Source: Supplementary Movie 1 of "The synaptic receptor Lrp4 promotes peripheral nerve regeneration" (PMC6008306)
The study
The authors use a laser to cut individual spinal motor nerves completely in living zebrafish larvae 5 days after fertilization, film what the axons do afterwards, and test whether the synaptic receptor Lrp4 has any role in regrowth. Each nerve has about 60 motor axons.

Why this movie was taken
It is part of the basic description of regrowth in animals with normal Lrp4, here a wild-type sibling. All spinal motor axons express GFP (mnx1:GFP), shown in grey; no other cell type is labelled. Single panel, lateral view: the proximal nerve stump is at the top, and ventral is toward the bottom. The opening view is labelled pre-lesion; the time-lapse then starts about 10 h after the cut, with a printed clock in minutes that reads 1260 min at the end. The frame interval is not stated. Coloured arrows were added by the authors to point at axons. Scale bar 10 µm.

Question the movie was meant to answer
When and how do cut motor axons grow out of the proximal stump, and how are their times of emergence and paths related to one another?

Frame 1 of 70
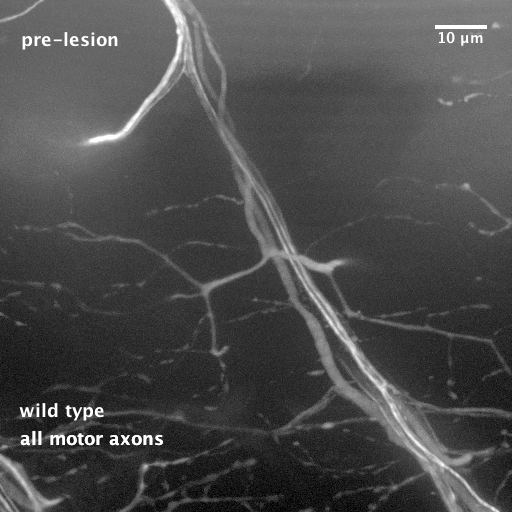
This spinal motor nerve is intact: about 60 motor neurons in the spinal cord send their axons ventrally through it to the trunk muscle, carrying the impulses that make the larva swim. GFP fills the motor axons themselves, so the continuous fascicles running from the proximal nerve into the ventral myotome show that none has yet been interrupted. The nerve is a mixed bundle, with a broad, evenly filled axon running beside finer, brighter strands. The broad one is probably a large-calibre primary motor axon and the others secondary axons, though the label cannot prove identity.

Along the way, axons leave the trunk and divide into thin, beaded branches between the muscle fibres, where they would form neuromuscular synapses. A thick proximal branch also leaves the bundle, and its abrupt end probably marks where it exits the imaged volume. Muscle, Schwann cells and macrophages are present but unlabelled.

Complete laser transection will separate the distal axons from their cell bodies. In other studies such fragments degenerate and are cleared, while Schwann cells help guide regrowth. The test is when each axon leaves the proximal stump, and whether later axons follow earlier ones or find their own paths. This frame supplies the original route for comparison.

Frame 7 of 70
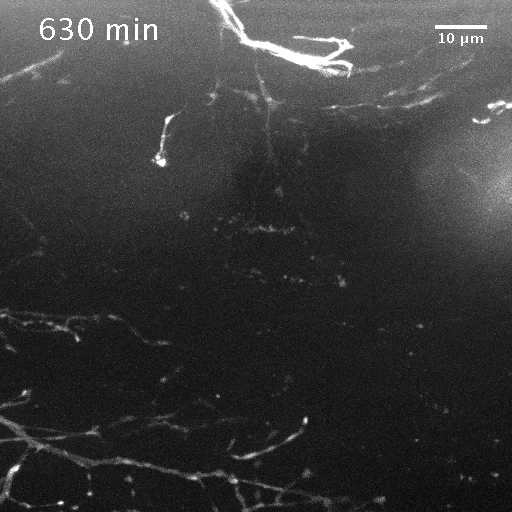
By about 10.5 h after the cut, the distal axons have degenerated and been largely cleared, while the axon segments still joined to their cell bodies survive in the proximal stump. Of the ventral fascicles only scattered GFP puncta and short beaded pieces remain. Branches likely belonging to a neighbouring nerve stay continuous, so this is axon loss and not bleaching. The breakdown happened in the unfilmed gap, probably by Wallerian degeneration, with unlabelled macrophages and Schwann cells removing the debris.

The stump may already be sprouting: at least two faint, thin processes run ventrally from it, one about 20 µm long with a small, branched swelling reminiscent of a growth cone. Uncleared remnants could look similar, so only advance in later frames will settle this. The stump's thick, bright bundle bends sharply sideways instead of following the old ventral path; it could be misdirected regrowth, retracted cut axons or a spared branch. Most of the roughly 60 axons have evidently not regrown ventrally.

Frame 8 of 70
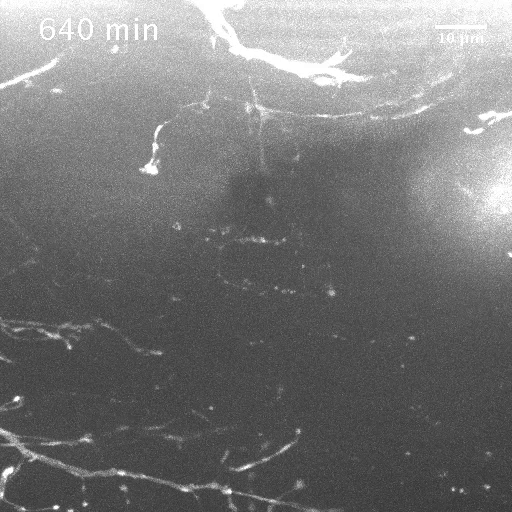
Over these 10 minutes the proximal stump sends out no clear new axon. Once the whole-field drift is discounted, the two thin ventral processes end about where they did, so they are stable or paused, or advancing too slowly to resolve here. They keep their shape without fragmenting, though 10 minutes is too short to separate living sprouts from remnants.

A long transverse strand now runs almost unbroken up to the branched swelling on the longer process. That swelling may therefore be a branch point or crossing instead of the growth cone suggested earlier. A fine thread likewise seems to link the other process to the bright, bulb-ended axon piece beside it, which could be a sprout or a surviving fragment. Because background brightened along with the axons, these links were probably revealed, not newly grown.

The sideways bundle's end has changed outline, possibly through branch remodelling, but saturation or a focus shift could explain it. The ventral route remains unreinnervated.

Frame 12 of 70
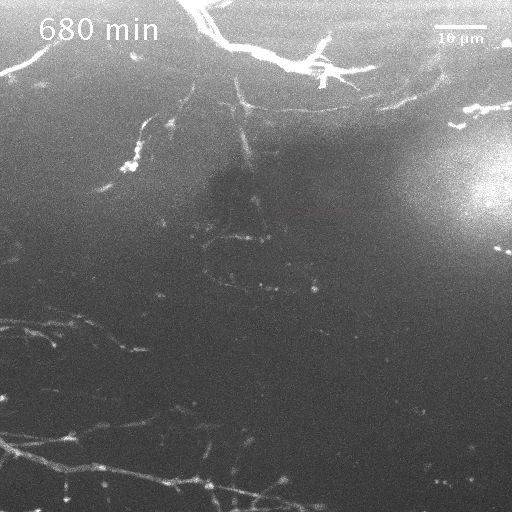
The proximal stump has begun active regrowth. Beyond the bulb-ended axon piece, a new tip appears and lengthens step by step, away from the stump and obliquely ventral, reaching about 8 µm past the bulb in 40 minutes while the bulb itself only drifts with the tissue. Such steady advance fits a living axon rather than the inert fragment considered earlier, although its thread back to the stump is now interrupted, so continuity is unproven. A second swelling, on the thin process behind it, has moved several micrometres toward this axon's base. It is possibly a follower's growth cone, though a shifting thread could look alike.

The sideways bundle's end puts out and withdraws short branches between frames, so its earlier outline change was probably genuine remodelling, as cut axons explore through actin- and microtubule-driven protrusion. The central process thickens and brightens without clear advance, perhaps as cytoplasm or another axon is added. Most axons still have not regrown ventrally.

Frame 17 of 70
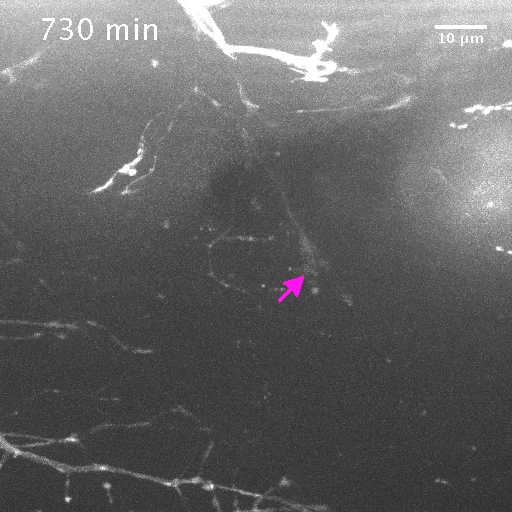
A new axon now leaves the central process and grows ventrally across the cleared gap, the first clear long-distance ventral regrowth here. Its tip barely moves from 690 to 700 min, then speeds up, covering about 17 µm by 730 min, with roughly 14 µm of that in the last 20. The broad, frayed end trailing a thin shaft fits a growth cone, probably advancing by actin-driven exploration with microtubules consolidating the shaft behind. The central process's earlier thickening may therefore have been material, or this axon, gathering before outgrowth.

Beside the bulb-ended axon, whose tip advances only a micrometre or so, a thin second process now runs closely parallel and nearly reaches the same level. This supports the follower suggested earlier, though part of it may have been too dim to see before. Its thread now seems to lead back toward the central process, so both may arise there. The follower may use the first axon or a shared Schwann cell substrate, which is unlabelled. The sideways bundle keeps remodelling its branches without net ventral growth.

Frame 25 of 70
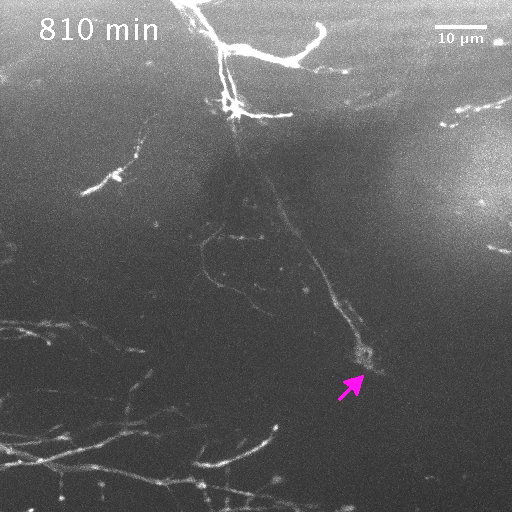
A single pioneer axon now crosses the gap, and the stump sends a second group of axons out behind it. The pioneer gains roughly 20 µm in 80 minutes, at a steady pace after about 760 min. Its growth cone splays into several strands, then gathers into a compact loop, leaving a thin, straight shaft and one short side strand. This fits exploratory protrusions being tested and mostly withdrawn while microtubules probably stabilise the favoured course.

From about 740 min, at least two brighter axons descend from the stump alongside the pioneer's proximal shaft. They reach about 12 µm within some 20 minutes and stall in a spiky cluster, from which a sideways branch grows. They may be following the pioneer or a shared, unlabelled Schwann cell substrate, and pausing at the injury gap to choose a direction.

A fainter, curved thread beside the pioneer's route also lengthens ventrally, by about 8 µm between 700 and 760 min, then stops; faintly, it leads back toward the central process. It is therefore probably another regrown axon on a separate course, so the pioneer is the successful leader and not the only early explorer. The supposed follower beside the bulb-ended axon breaks into beads and fades while that axon does not advance, weakening my pioneer–follower reading there. Neighbouring-nerve branches that appear abruptly at 780 min probably reflect a change in focal depth rather than growth.

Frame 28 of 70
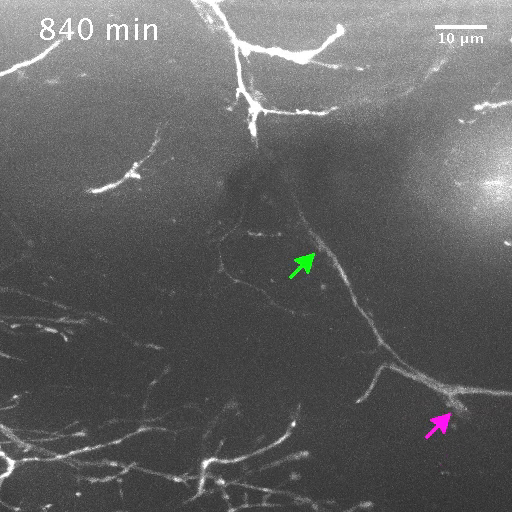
A second axon now follows the pioneer: from 820 min a broad, frayed end moves ventrally along the pioneer's shaft, about 8 µm in 20 minutes. Its close match to that course is the strongest support yet for following, though both axons may instead read a shared, unlabelled Schwann cell substrate. Emergence is therefore staggered by roughly two hours.

The pioneer speeds up, its growth cone covering about 15 µm in 30 minutes, roughly twice its earlier pace. At 830 min the growth cone bends onto a smooth transverse strand with a hooked end and spreads along it; by 840 min a frayed tip is already leaving the strand ventrally. Strand and hook are absent at 820 min and complete at 840 min, just as new segments of neighbouring-nerve branches appear, so a change in imaged depth probably revealed an existing axon. Companion movies of other larvae show a similar smooth GFP-positive fibre crossing near the ventral nerve path before injury. The pioneer probably uses this axon as a brief foothold, though a rapid side branch of its own cannot be excluded.

The cluster I called stalled is moving again: a bright process reaches some 5 µm ventrally and the sideways branch lengthens similarly.

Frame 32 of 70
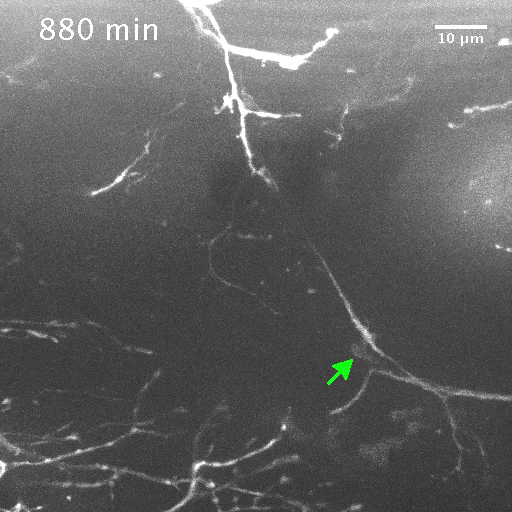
The pioneer has now branched, while the follower advances along its shaft and a third axon, or small group, sets out from the stump. The pioneer's growth cone grows ventrally about 8 µm by 850 min, then slows and forks into two thin, fading branches, perhaps testing two routes or leaving focus. The long transverse strand and hook barely change as it passes, which supports an existing axon that the pioneer contacted and left.

The follower's thick front covers about 20 µm, fastest at first. Near that crossing it spreads a faint, veil-like protrusion off the pioneer's shaft, so it can probably explore beyond the shared path.

At the stump, the bright process extends about 9 µm, now with a frayed tip aimed along the same course, while its sideways branch shortens by roughly 4 µm. The nerve is probably favouring the ventral branch, though contact guidance and shared substrate remain indistinguishable.

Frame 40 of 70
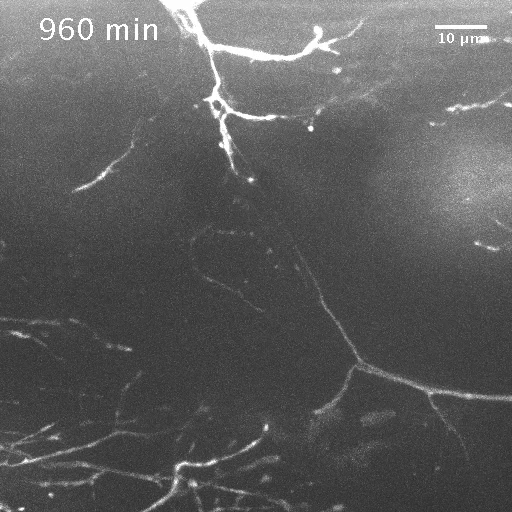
The follower turns at the crossing, leaves its straight ventral line and grows along the transverse strand. Its bright front travels about 17 µm between 880 and 930 min, reaching the point where the thin ventral branch leaves. At 940 min the base of that branch and the strand beyond both brighten, and at 950 min the brightening has moved farther down the branch, so the follower probably sends material or a tip into the pioneer's ventral branch and may also continue along the strand. Both signals then fade, so neither choice is seen to last. From about 900 to 910 min the shaft joins the strand nearer the hook, as if the axons had zippered together by adhesion. Only one of the two fading ventral branches remains clear.

The third process sends a thin filament about 7 µm farther by 900 to 910 min, then has pulled back by 930 min to slightly behind its starting point, so it has not committed to the ventral path. Behind it the shaft separates into several strands, suggesting more axons have entered. The lower sideways branch lengthens, and the upper bundle sprouts a new branch of about 10 µm, so exploration away from the ventral path continues.

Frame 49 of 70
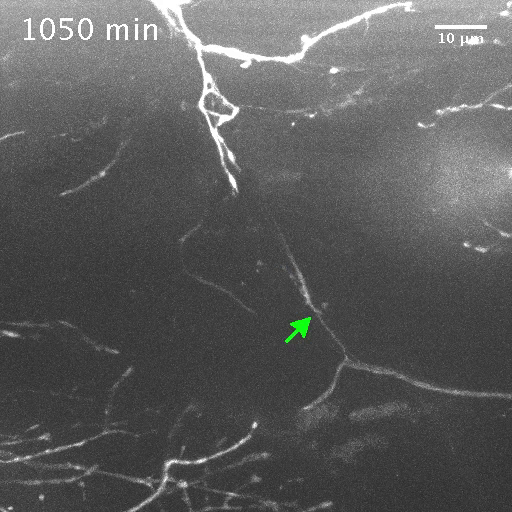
A further axon now follows the pioneer's path, about three hours after the first follower set out. Between 970 and 1000 min an outer strand of the stump's ventral process sends out a thin extension that gains roughly 13 µm along the pioneer's course. At 1000 min it lines up with the authors' arrow, a few micrometres short of it, so this strand is probably the follower's parent, though a dim stretch still separates them. From 1010 min the front shows as a brighter stretch on the thin shaft, and by 1050 min it has moved roughly 10 µm toward the crossing, more slowly than the first follower. It thickens and frays at the tip like a growth cone. Repeated use of one course strengthens the case for following, though the unlabelled substrate could still guide each axon.

At the stump, the ventral strands separate into several tips that probe and withdraw; one faint extension at 1030 min is gone by 1050. The lower sideways branch retracts by about 10 µm, leaving a looped base, while the upper bundle consolidates one branch and extends it about 10 µm away from the ventral route. Selection is therefore not uniformly ventral. The last thin ventral branch beyond the crossing fades by 1020 min, probably pruned unless it left focus.

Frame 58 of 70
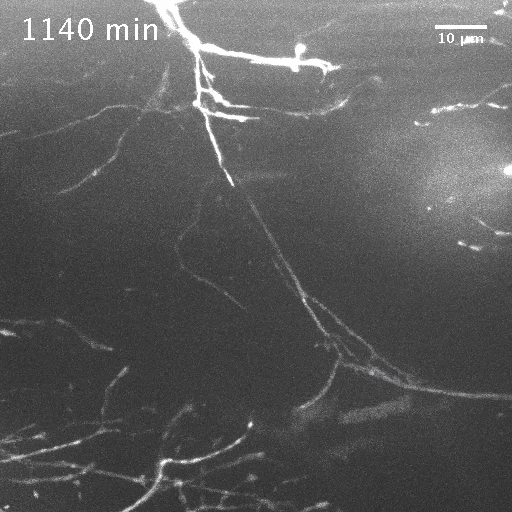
The axon marked by the authors' arrow leaves the pioneer's shaft before the crossing, cuts the corner, and rejoins the transverse strand farther along. Its front covers roughly 18 µm from 1050 to 1090 min, faster than before, and joins the strand by about 1110 min. Followers are therefore not tied to the pioneer by unbroken contact. This axon probably reads cues in the tissue between, or contacts unlabelled cells, then adheres to the strand. From 1070 min a second frayed front runs down the older shaft from the same point of departure, nearing the crossing by about 1090 min. The follower may have forked to test both routes, or a further axon may have kept to the pioneer while the first cut across. By 1140 min fine strands bridge the two routes, and a bright swelling sits on the strand just past the crossing. The shared shaft can now be traced almost to the stump's ventral process, its likely origin.

At the stump, the several ventral tips resolve into one straight process that does not advance. The looped branch extends sideways by about 11 µm by 1070 min, then partly withdraws. The upper bundle's branch, which I called consolidated, shrinks to a stub, mostly by 1080 min, while a neighbouring branch lengthens: exploration remains reversible.

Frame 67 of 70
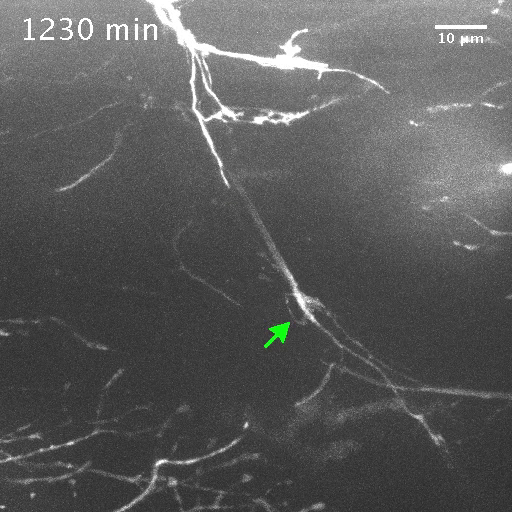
Another axon now follows the established course, about three hours after the previous follower. Its broad front, marked by the authors' arrow, appears just beyond the stump's bright ventral process at 1190 min and covers roughly 24 µm in 40 minutes. Where the two routes part, its growth cone splays into several strands, probably sampling both. Because it emerges where that process dims, the end I called stalled is probably the shared shaft changing depth.

Beyond the crossing, an axon leaves the strand and grows ventrally about 12 µm between 1170 and 1190 min, then slows while its tip splays; it is probably the one whose swelling sat on the strand at 1140. The shaft has also peeled away from the hook and crosses the strand separately, favouring a neighbouring axon used as a temporary substrate.

At the stump, sideways branches form a beaded meshwork. The upper bundle extends about 17 µm by 1200 min, withdraws almost all of it by 1220, and by 1230 has pushed out again about 9 µm on a slightly more ventral heading. Off-route exploration therefore continues as repeated trials, not one slow retraction.

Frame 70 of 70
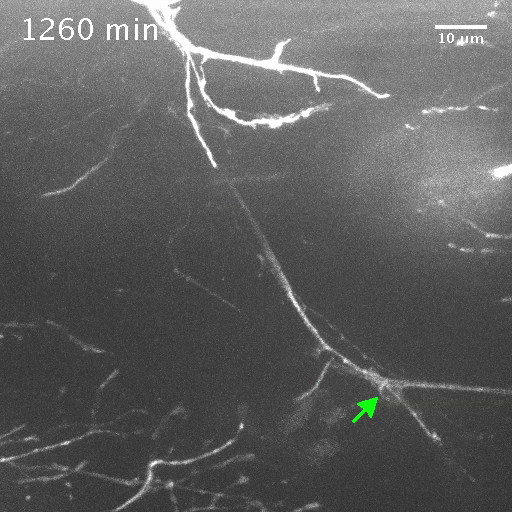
The newest follower commits to one route at the fork. Its growth cone, marked by the authors' arrow, advances about 22 µm along the lower shaft, probably the pioneer's, at a steady 6 to 8 µm every 10 minutes. The strands it had splayed at 1230 min are lost: the side loop collapses to a patch that fades, and the corner-cutting path stays thin and beaded. Actin-rich protrusions probably withdraw as microtubules invade the favoured one. At the crossing it splays again between the transverse strand and the ventral axon, and the movie ends with that choice unresolved.

The ventral axon's bright tip barely moves, although a faint thread reaches several micrometres beyond it. At the stump, the sideways meshwork consolidates into one arc, and the upper bundle loses most side sprouts while its distal branch thickens without lengthening.

Across the recording, axons set out hours apart and largely reuse one course, with local detours. This supports pioneer–follower growth, but unlabelled Schwann cells could provide the same track, and few of the 60 axons can be resolved regrowing ventrally.

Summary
Each motor neuron keeps its cell body in the spinal cord, so cutting the nerve strips ventral muscle of its axons while the proximal segments survive and can regrow. By 630 min the distal axons were largely gone, probably through unfilmed Wallerian degeneration and clearance, and the stump bore only thin processes. From about 690 min a pioneer with a frayed growth cone grew ventrally across the gap. It covered about 17 µm by 730 min and reached the transverse strand at about 830 min. Further axons travelled along much the same course: one from 820 min, another from about 1000 min, and another just beyond the stump's bright process at 1190 min. They thickened the route, but also turned, cut a corner and splayed at forks. Meanwhile the stump's other branches extended and withdrew away from the path. By 1260 min a thin ventral tract had formed, one axon extended ventrally beyond the crossing, and the newest follower had not chosen its exit.

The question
The movie answers this partly. It shows emergence clearly as staggered: the pioneer crosses first (frames 13–17, 690–730 min), and followers appear at about 820, 1000 and 1190 min (frames 26–28, 44–49, 63–70), roughly two to three hours apart. They travel mainly along the pioneer's course, the pattern expected if pioneers guide followers. Departures from it (frames 32–40, 50–55) show that following is not obligatory. Three things stay open: exact emergence times, because the shaft is dim beside the stump; whether some fronts are branches of one axon, because all axons share GFP; and whether followers read the pioneer or unlabelled Schwann cells, which in a companion wild-type movie line the old route before axons return. Removing the pioneer would test that.

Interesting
1. The transverse strand and its hook come into view between 830 and 840 min, together with parts of neighbouring branches, and regrowing axons join, cross or leave them. They are probably an existing axon revealed by a change in imaged depth and used as a temporary substrate; similar fibres cross near the nerve before injury in two companion movies. I am fairly confident, though a branch of the pioneer cannot be excluded. Labelling single neurons in different colours, or ablating the strand, would test this.

2. The stump's off-route branches repeatedly extend and shrink; the upper bundle grew about 17 µm by 1200 min, lost nearly all of it by 1220, and pushed out again about 9 µm by 1230. Remodelling is well supported, though focus changes contribute. In other larvae of this injury model, axons likewise extend and retract repeatedly before stabilising (PMC6396928). Selective stabilisation by ventral cues could explain it. Imaging microtubule plus ends together with labelled Schwann cells would show whether contact predicts survival.

3. A thin, curved thread beside the ventral route is faintly visible from 640 min, lengthens by about 8 µm between 700 and 760 min, then persists without growing to 1260 min, yet no follower visibly uses it. Its growth suggests a regrown axon more than a remnant, so being an axon-like track may not suffice to attract followers. My confidence is moderate, because the thread is dim and its link to the stump faint. Photoconversion at the cell bodies would reveal whether it is connected.

